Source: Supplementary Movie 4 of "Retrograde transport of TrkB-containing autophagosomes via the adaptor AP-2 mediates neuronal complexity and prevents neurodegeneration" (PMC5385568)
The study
The authors use cultured mouse cortical and hippocampal neurons, live imaging and knockout mice to test what the endocytic adaptor AP-2 and autophagosomes do in neurons, and how they relate to the BDNF receptor TrkB.

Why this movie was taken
To film TrkB and an autophagosome marker together in the axon of a living neuron. The neuron expresses TrkB-mRFP (red, the receptor) and eGFP-LC3 (green, a marker of autophagosomes). The text links this movie to BDNF-stimulated neurons; it appears to be a control neuron, but genotype is not stated for the file. Three panels show the same field: red at left, red and green merged in the middle, green at right (channel assignment inferred from the colours). Methods give widefield imaging at 37 °C, 12–16 days in culture, one image per second for 30 s; no clock is printed, so the exact timing of this file is unsure. The direction of the cell body is not marked. Scale bar 5 µm.

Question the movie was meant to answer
Where are the TrkB and LC3 signals in the axon relative to each other, and how, if at all, do they behave over time?

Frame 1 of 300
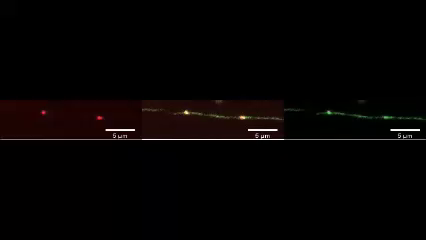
This is a stretch of axon from a cultured neuron, a narrow cytoplasmic tube through which organelles move along microtubules. BDNF binding activates TrkB, which is internalised and can keep signalling from endosomes carried toward the cell body. Autophagosomes enclose cytoplasm in a double membrane. Soluble LC3 becomes lipid-anchored to that membrane, so eGFP-LC3 reports both a diffuse cytosolic pool and bright puncta. In other work, axonal autophagosomes often form distally, fuse with late endosomes to become amphisomes, and travel to the soma by dynein. The experiment asks whether TrkB and LC3 share a carrier here, and whether they move together.

At the start, TrkB is concentrated in two compact puncta about 9–10 µm apart, with little visible receptor between them, as expected if it is packed into vesicles. LC3 fills the axon faintly and peaks at more than twice the axonal level at both TrkB sites, compact at one, and slightly dimmer and drawn out along the axon at the other. Both are therefore candidate TrkB-containing autophagosomes or amphisomes. The visible eGFP does not show that they are neutral: acid dims only LC3 sealed inside, not LC3 on the outer membrane, and in other neurons nearly all axonal LC3 organelles have already matured into acidic amphisomes (PMC9768381). Widefield overlap cannot separate one organelle from two closely apposed ones, and a single frame cannot show transport; shared movement would be stronger evidence.

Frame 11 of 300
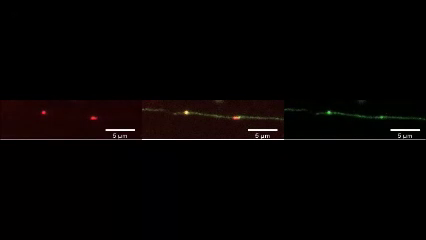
One TrkB carrier has been transported along the axon while the other stayed put. The carrier with the weaker LC3 signal moved about 1 µm toward its stationary neighbour, narrowing the gap to roughly 8.5 µm, and its LC3 peak shifted by nearly the same amount in the same direction. The held frames before this jump suggest it spans one acquisition interval; if that is about 1 s, the speed fits microtubule motors such as dynein or kinesin. Without a marked soma, the direction cannot identify the motor.

The joint shift is the first evidence that the two proteins travel together. However, LC3 sits about half a micron behind TrkB's centre, an offset already present at the start and larger than at the stationary punctum. This could reflect sequential exposure of a moving organelle, an uneven or elongated amphisome, or two tethered organelles. The stationary carrier keeps both markers, perhaps anchored or between runs.

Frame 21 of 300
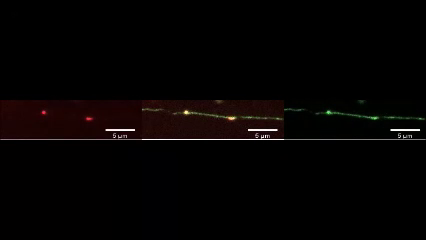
The moving TrkB carrier has taken another step toward its stationary neighbour, so its transport has kept the same direction over two successive steps. TrkB advanced about 0.8 µm, bringing the two puncta to within roughly 7.7 µm of each other, as expected for a motor-driven run along microtubules rather than undirected jitter. Its LC3 centre moved clearly farther, about 1.3 µm, so the two markers now overlap much more closely, with a remaining offset near that of the stationary punctum.

This strengthens the case for joint transport. The narrowing offset could mean that the carrier was slower between the two colour exposures, or that an elongated amphisome turned or two tethered organelles drew together. LC3 also looks brighter at this carrier, but it brightens along the whole axon too, so focus or intensity changes may contribute; new LC3 recruitment cannot be inferred. The stationary carrier keeps both markers in place, showing that transport state differs between organelles in the same axon.

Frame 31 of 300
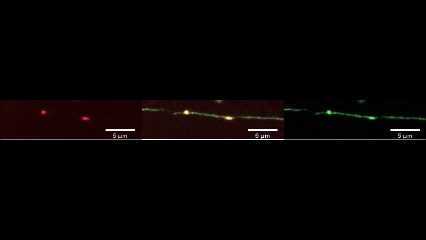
The axon continues to transport the mobile TrkB carrier toward its stationary neighbour, with a third successive step and no reversal. TrkB advanced about 0.6 µm, leaving the puncta roughly 7.1 µm apart, and the LC3 centre moved about 0.4 µm with it, slipping slightly behind again. Repeated joint displacement makes chance overlap with a fixed LC3 structure unlikely; it supports a TrkB-containing autophagosome or amphisome, although two tethered organelles pulled together remain possible.

The steps so far, about 1.0, 0.8 and 0.6 µm, hint at slowing, but three intervals are too few to separate this from normal variation in motor-driven runs. The moving carrier's TrkB signal stays stretched along the axon while the stationary one is rounder, perhaps because the organelle is elongated or because it moves during the exposure. The stationary carrier still holds both markers, so carrying TrkB and LC3 together does not by itself ensure movement.

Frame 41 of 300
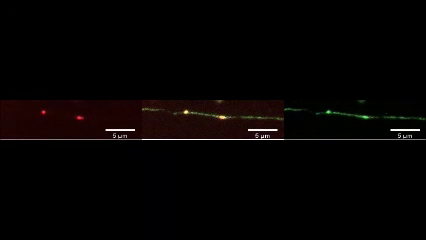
The axon carries the mobile TrkB organelle a fourth step toward its stationary neighbour, still without a reversal. TrkB advanced about 1.0 µm, leaving the puncta roughly 6.2 µm apart. This step matches the first, so the slowing suggested earlier is not supported; the motors are more likely sustaining one run at fluctuating speed, averaging nearly 0.9 µm per interval (about 0.9 µm/s if frames are 1 s apart).

LC3 moved about as far, and the place it left has returned to the faint level of the surrounding axon. The LC3 enrichment therefore belongs to something travelling with TrkB, not to a fixed patch of axon. Its remaining offset is close to that at the stationary carrier, so part of it is probably colour misalignment. A single TrkB-containing autophagosome or amphisome fits best, although tight tethering remains possible. The stationary organelle keeps both markers, with no sign that it is being released.

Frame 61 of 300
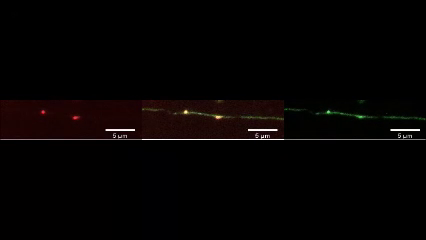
The axon's mobile TrkB organelle is slowing almost to a stop, still short of its stationary neighbour. TrkB first advanced about 0.6 µm, then only about 0.1 µm, leaving the puncta roughly 5.5 µm apart, without reversal. The run that looked sustained at the last note has therefore now slowed. In other work, such pauses come from opposing motors, motor detachment or obstacles on the microtubule; this movie cannot choose between them.

LC3 slowed in step with TrkB, advancing about 0.5 µm and then 0.3 µm. Sharing a near-stop as well as a run favours one TrkB-containing autophagosome or amphisome, or two organelles bound tightly enough to act as one.

The near-pause is also informative about shape: TrkB is still drawn out along the axon, so its elongation is probably real rather than motion blur. The small LC3 offset also persists and matches that of the stationary carrier, supporting colour misalignment over movement between exposures.

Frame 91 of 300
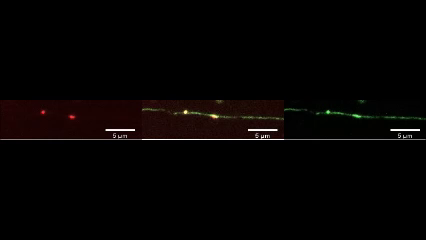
The axon's mobile TrkB organelle holds its pause for about two intervals, then starts moving again toward its stationary neighbour. TrkB shifts by only 0.1–0.2 µm at a time, including one slight backward step, and then advances about 0.5 µm, leaving the puncta roughly 4.9 µm apart. LC3 shares the backward step and the resident stays put, so the step is probably a real, brief slip or pull by opposing motors. Resuming in the original direction suggests that motors stayed attached or re-engaged, rather than the organelle having docked.

LC3 pauses and restarts with TrkB, which again supports a shared carrier, but the two profiles do not match exactly. LC3 extends to the trailing side during the pause, then stretches along the axon beyond both ends of the TrkB signal on restart. This could be an uneven, deformable amphisome, tethered organelles, or motion between colour exposures.

TrkB became more compact during the pause, so the earlier tail was not a fixed shape, and motion blur or deformation is again plausible. The stationary carrier keeps both markers in place.

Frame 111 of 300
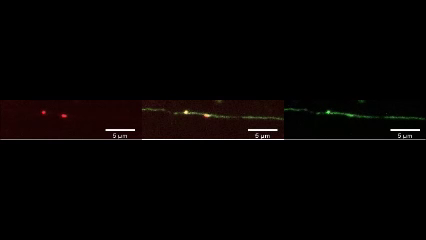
The axon has returned its mobile TrkB organelle to a run, so the earlier slowdown was a pause rather than docking. TrkB advances about 0.5 µm, then 0.8–0.9 µm, back to the pace of the first steps and in the same direction, leaving the puncta roughly 3.5 µm apart. The motors that drove the first run probably re-engaged or overcame whatever held them, though the movie does not identify them.

LC3 follows less tightly at first: it barely moves and trails TrkB, then covers about 1 µm and makes up part of the lag, ending about 0.2 µm farther behind than at the stationary carrier. This lag and partial catch-up fits a stretchable amphisome, tethered organelles pulled into line, or separate colour exposures of a moving organelle.

LC3 is also fainter on the mobile carrier while its TrkB stays bright. Acid quenching of eGFP is possible, but blur, focus or background could explain one dim image. The stationary carrier keeps both markers.

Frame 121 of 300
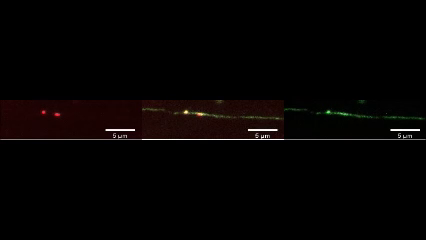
The axon keeps its mobile TrkB organelle running at full pace, so the motors have fully recovered from the pause. TrkB advances about 1.1–1.2 µm in the same direction, the longest step so far, leaving the puncta roughly 2.3 µm apart. The organelle shows no slowing as it nears its stationary neighbour. Whether the two will stop together, fuse or pass cannot yet be told.

LC3 moves with TrkB by nearly the same distance and keeps a small trailing offset, so the larger lag at the restart was temporary and did not separate the markers. LC3 on this organelle is now drawn out over a longer stretch of axon, so part of its dimness is probably spreading of the same signal rather than acid quenching or loss of LC3. TrkB, in contrast, is no longer than it was during the pause, although this is the fastest step. Simple motion blur should lengthen both markers, so stretching of an unevenly marked organelle, a trailing tethered LC3 structure, or a difference in exposure is more likely. The stationary organelle stays compact and retains both markers.

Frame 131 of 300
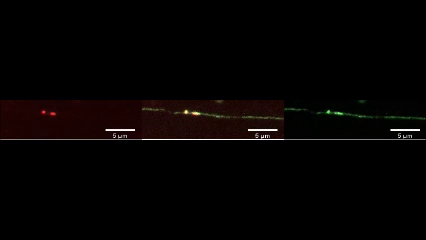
The axon brings its mobile TrkB organelle to within about 1.6 µm of the stationary one, continuing the same directed run with a slightly shorter step of roughly 0.7 µm. One shorter step is within the variation seen earlier, so it does not show that the organelle is braking for its neighbour. The two TrkB puncta are still separated by a dim gap, so there is no sign yet of contact or fusion, and the stationary carrier has not moved in response.

LC3 advances by nearly the same distance and stands out again from the axonal pool, forming a short stretch that overlaps TrkB and extends a little behind it. Its recovery weakens the acid-quenching idea for the recent dimness; motion blur, focus or a changing orientation is more likely. The trailing LC3 still fits an elongated amphisome with unevenly distributed markers, or a tethered LC3 organelle, and separate colour exposures could exaggerate it.

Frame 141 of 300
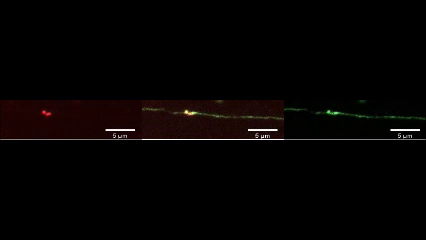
The axon has brought its mobile TrkB organelle up against the stationary one. TrkB advances another 0.8 µm or so in the same direction, so the motors have not braked on approach. The two centres are now about 0.8 µm apart and their signals meet, but two TrkB peaks remain, so this is close apposition at widefield resolution and not evidence of fusion. The mobile TrkB lies slightly to one side of the stationary organelle, with its leading edge reaching alongside it. It may be on a neighbouring microtubule that would let it pass, though tethering is equally possible. The stationary organelle has not been pushed or recruited into the run.

LC3 on the mobile carrier advances somewhat less and now trails TrkB more distinctly, by roughly half a micron. The larger lag again fits an elongated amphisome with unevenly distributed markers or a tethered LC3 organelle, with movement between colour exposures possibly adding to it.

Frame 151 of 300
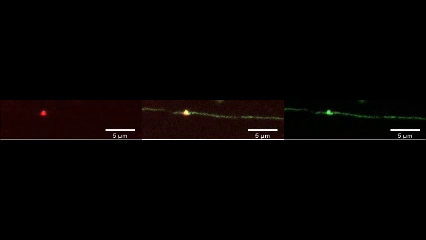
The axon has carried its mobile TrkB organelle alongside the stationary one, and widefield imaging can no longer separate them. The two TrkB peaks of the last note have become one compact signal, broadened across the axon on the side where the mobile organelle was running and reaching slightly ahead of the stationary one. That fits a further advance of about 0.8 µm at undiminished pace, with the two organelles now side by side across the axon. Fusion, tethering and passing on a neighbouring microtubule would all look like this. What emerges next should help: a separate TrkB organelle continuing onward would argue against full fusion.

LC3 has also gathered at the shared site, with a short shoulder on the trailing side, and the stretch it occupied behind has faded nearly to the axonal level. The trailing LC3 therefore moved up with TrkB rather than being left behind, which supports a linked or elongated carrier. The stationary organelle has not visibly been displaced.

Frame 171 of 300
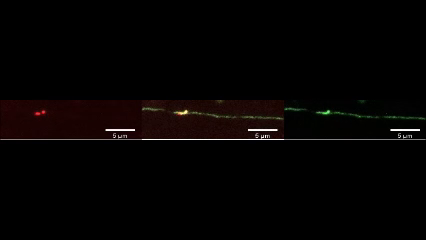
The axon's mobile TrkB organelle is passing its stationary neighbour, so the meeting was not a lasting fusion. The merged TrkB signal first stretches along the axon, then resolves into two puncta about 1 µm apart. One keeps the stationary organelle's place and compact form, while the other, again elongated, emerges on the far side, offset across the axon. That favours passage along a neighbouring microtubule, although brief contact with exchange of content, or a swap in which the resident organelle left instead, cannot be excluded.

TrkB advances roughly 0.5 µm per interval, below the 0.8 µm approach pace. Crowding or transient tethering may be slowing it, but ordinary speed variation would look the same.

LC3 spreads from the stationary site toward the departing TrkB, peaking behind it by about half a micron. Some LC3 therefore probably leaves with TrkB, as an uneven or tethered carrier would, but overlap with the stationary organelle's LC3 still prevents clean assignment.

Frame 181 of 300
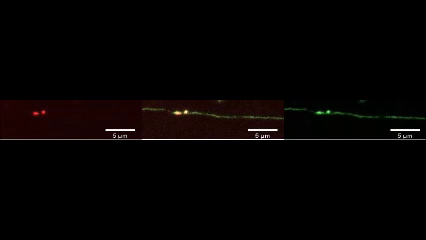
The axon's two organelles have now separated in both markers, and each keeps its own TrkB and LC3. The LC3 that bridged them has resolved into two puncta with a much dimmer gap, one at the resident organelle and one on the organelle that has passed. This settles the assignment left open in the last note: LC3 does leave with TrkB. Neither marker was visibly left behind or stripped away by the encounter, although a small exchange of content would go unnoticed.

TrkB advances only about 0.3 µm, leaving the puncta roughly 1.3 µm apart, while the LC3 peak moves farther and catches up, with a faint extension now ahead of TrkB. The organelle has entered a short stretch of axon that already held diffuse LC3, so part of this extension may be cytosolic. The catch-up itself still favours a deformable amphisome or a tethered pair over a fixed colour offset, though separate exposures may contribute. The departing organelle is slowing again, perhaps through residual tethering or crowding, or as an ordinary motor pause.

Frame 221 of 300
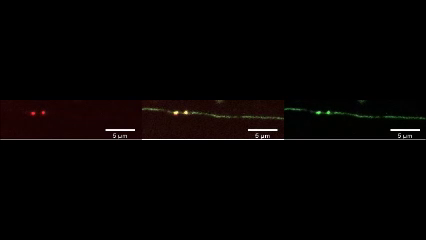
The axon's mobile TrkB organelle has dropped from its run into a slow creep just beyond its stationary neighbour, its second near-pause. TrkB moves only about 0.1 µm per interval over four intervals, still in the original direction, widening the gap from 1.3 to roughly 1.7 µm. Weakly engaged or opposed motors, local crowding or a residual tether could hold it back. The steady drift away argues against firm docking, and the resident organelle does not follow.

The slowing organelle also becomes more compact in both markers, as TrkB did in the first pause. Motion blur cannot be the whole reason, because TrkB was no longer in the fastest steps of the second run than in the first pause. Relaxation after motors stop pulling, or a change of orientation, is at least as likely. The LC3 peak barely moves while TrkB creeps ahead of it, restoring a small trailing offset close to that at the resident organelle. The catch-up in the last note was thus temporary. Close alignment at near-rest fits one TrkB-containing autophagosome or amphisome, though a tightly tethered pair would look the same.

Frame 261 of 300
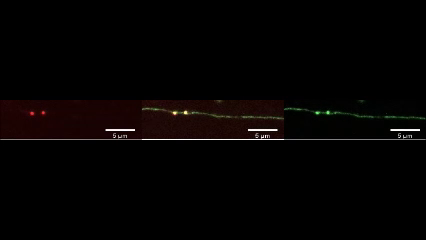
The axon's mobile TrkB organelle has gone from creeping to a near-complete stop just beyond its neighbour. It drifts about 0.2 µm farther at first, then holds its place, leaving the puncta roughly 1.8–1.9 µm apart; the remaining shifts are no larger than those of the resident organelle. This rest is already longer than the first pause. The organelle has halted at the edge of a short stretch where the axonal LC3 signal was faintest before it arrived. The axon may be thinner there, which could hinder passage, or it may only bend out of focus. Disengaged or balanced motors, or anchoring to the cytoskeleton, could equally hold the organelle, and nothing here shows whether it will restart.

LC3 stops with TrkB and stays bright at both organelles, so there is no sign of marker separation or progressive acid quenching. At rest, the two markers are offset by almost the same small amount at both organelles, as a uniform colour or panel shift would give. The larger LC3 lags therefore belonged to the moving organelle, through stretching, a tether or separate exposures. At this resolution, the resting organelle shows no clear mismatch between its TrkB and LC3.

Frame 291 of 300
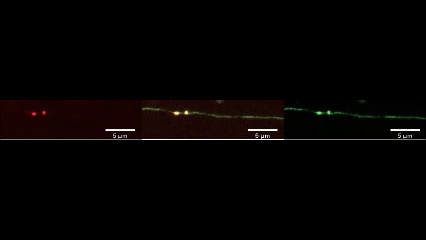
The axon's mobile TrkB organelle leaves its rest by creeping back toward the resident organelle, its first sustained reversal. After holding still for about one interval, TrkB moves back roughly 0.2 µm, then 0.1 µm more, narrowing the gap from about 2.0 to 1.7 µm. The resident shifts slightly the same way, but mostly while the mobile organelle was still holding, so drift explains little of the retreat. A brief win by opposing motors is possible, but so is recoil of a tether or passive relaxation, since this is far slower than the earlier runs.

LC3 moves back with TrkB, so the markers have now shared runs, pauses and this small retreat. That favours one TrkB-containing autophagosome or amphisome, with a tightly tethered pair still possible. LC3 also lengthens along the axon at this slow speed, where motion blur should be small; a deforming or turning organelle is more likely. Both organelles keep both markers, although co-transport alone does not show that TrkB is still signalling.

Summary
Axons move receptors and autophagosomes along microtubules, and LC3 bound to the autophagosome membrane stands out as puncta above the diffuse cytosolic pool. In this axon, two organelles carried both TrkB and LC3. One stayed nearly in place throughout. The other covered roughly 11.5 µm along the axon in one predominant direction. Each acquired image is held for ten movie frames; if images are 1 s apart, it ran at about 0.8 µm/s for the first 5 s (frames 1–51), a pace typical of microtubule motors. It nearly paused at about 6–8 s, with one slight backward step, then ran again at up to about 1.1–1.2 µm/s (frames 91–151). It reached the resident organelle at about 14–15 s, could not be resolved from it, and by about 17–18 s a separate punctum had emerged on the far side (frames 171–181). It then crept, stopped, and by frame 291 had moved back about 0.3 µm. The motor and the direction of the cell body remain unknown.

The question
TrkB and LC3 are enriched together at both puncta, and at the mobile one they travel together. They share the first run (frames 1–41), the pause and restart (61–121), the separation beyond the resident (171–181), and the late stop and small retreat (221–291). Repeated shared movement makes chance overlap unlikely and favours TrkB-containing autophagosomes or amphisomes, as described for BDNF/TrkB in other neurons (PMC6884526). The movie therefore answers the question clearly for co-localisation and co-transport in this axon, but only partly for TrkB being inside an autophagosome: a tightly tethered pair would look the same in widefield. The caution matters, because another study found BDNF carriers largely distinct from LC3 organelles, with its one co-moving pair apparently tethered (PMC9768381). The movie does not show retrograde direction, TrkB signalling, or a role for AP-2 or BDNF.

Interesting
First, organelles with the same two markers behaved differently: one ran while its neighbour stayed. The resident may be anchored or lack active motors. The difference is clear, its cause unknown. Longer imaging with labelled dynein, kinesin and anchoring proteins such as syntaphilin could test it.

Second, the mobile organelle passed the resident, slightly offset across the axon, then slowed to a stop within 2 µm, at the edge of a stretch where axonal LC3 had been faint. This could mean passage on another microtubule, followed by crowding, a residual tether or a narrowing of the axon. TrkB amphisomes are also known to halt at presynaptic boutons (PMC6884526), but no synaptic marker is present here. Passage is likely, though a swap of organelles is possible; the reason for stopping is a guess. Photoconverting TrkB on one organelle would test identity and content exchange, a bouton marker would test a synaptic stop, and many encounters would show whether stopping nearby exceeds chance.

Third, LC3 sometimes trailed TrkB or was drawn out along the axon during movement (frames 101, 121, 141), and lengthened slightly in the slow retreat (frame 291). At rest the markers were offset about equally at both organelles, as a uniform colour or panel shift would give. This suggests a deformable, unevenly marked amphisome or a tethered pair, with low confidence because exposure timing and resolution contribute. Simultaneous two-colour super-resolution imaging or correlative electron microscopy would decide.

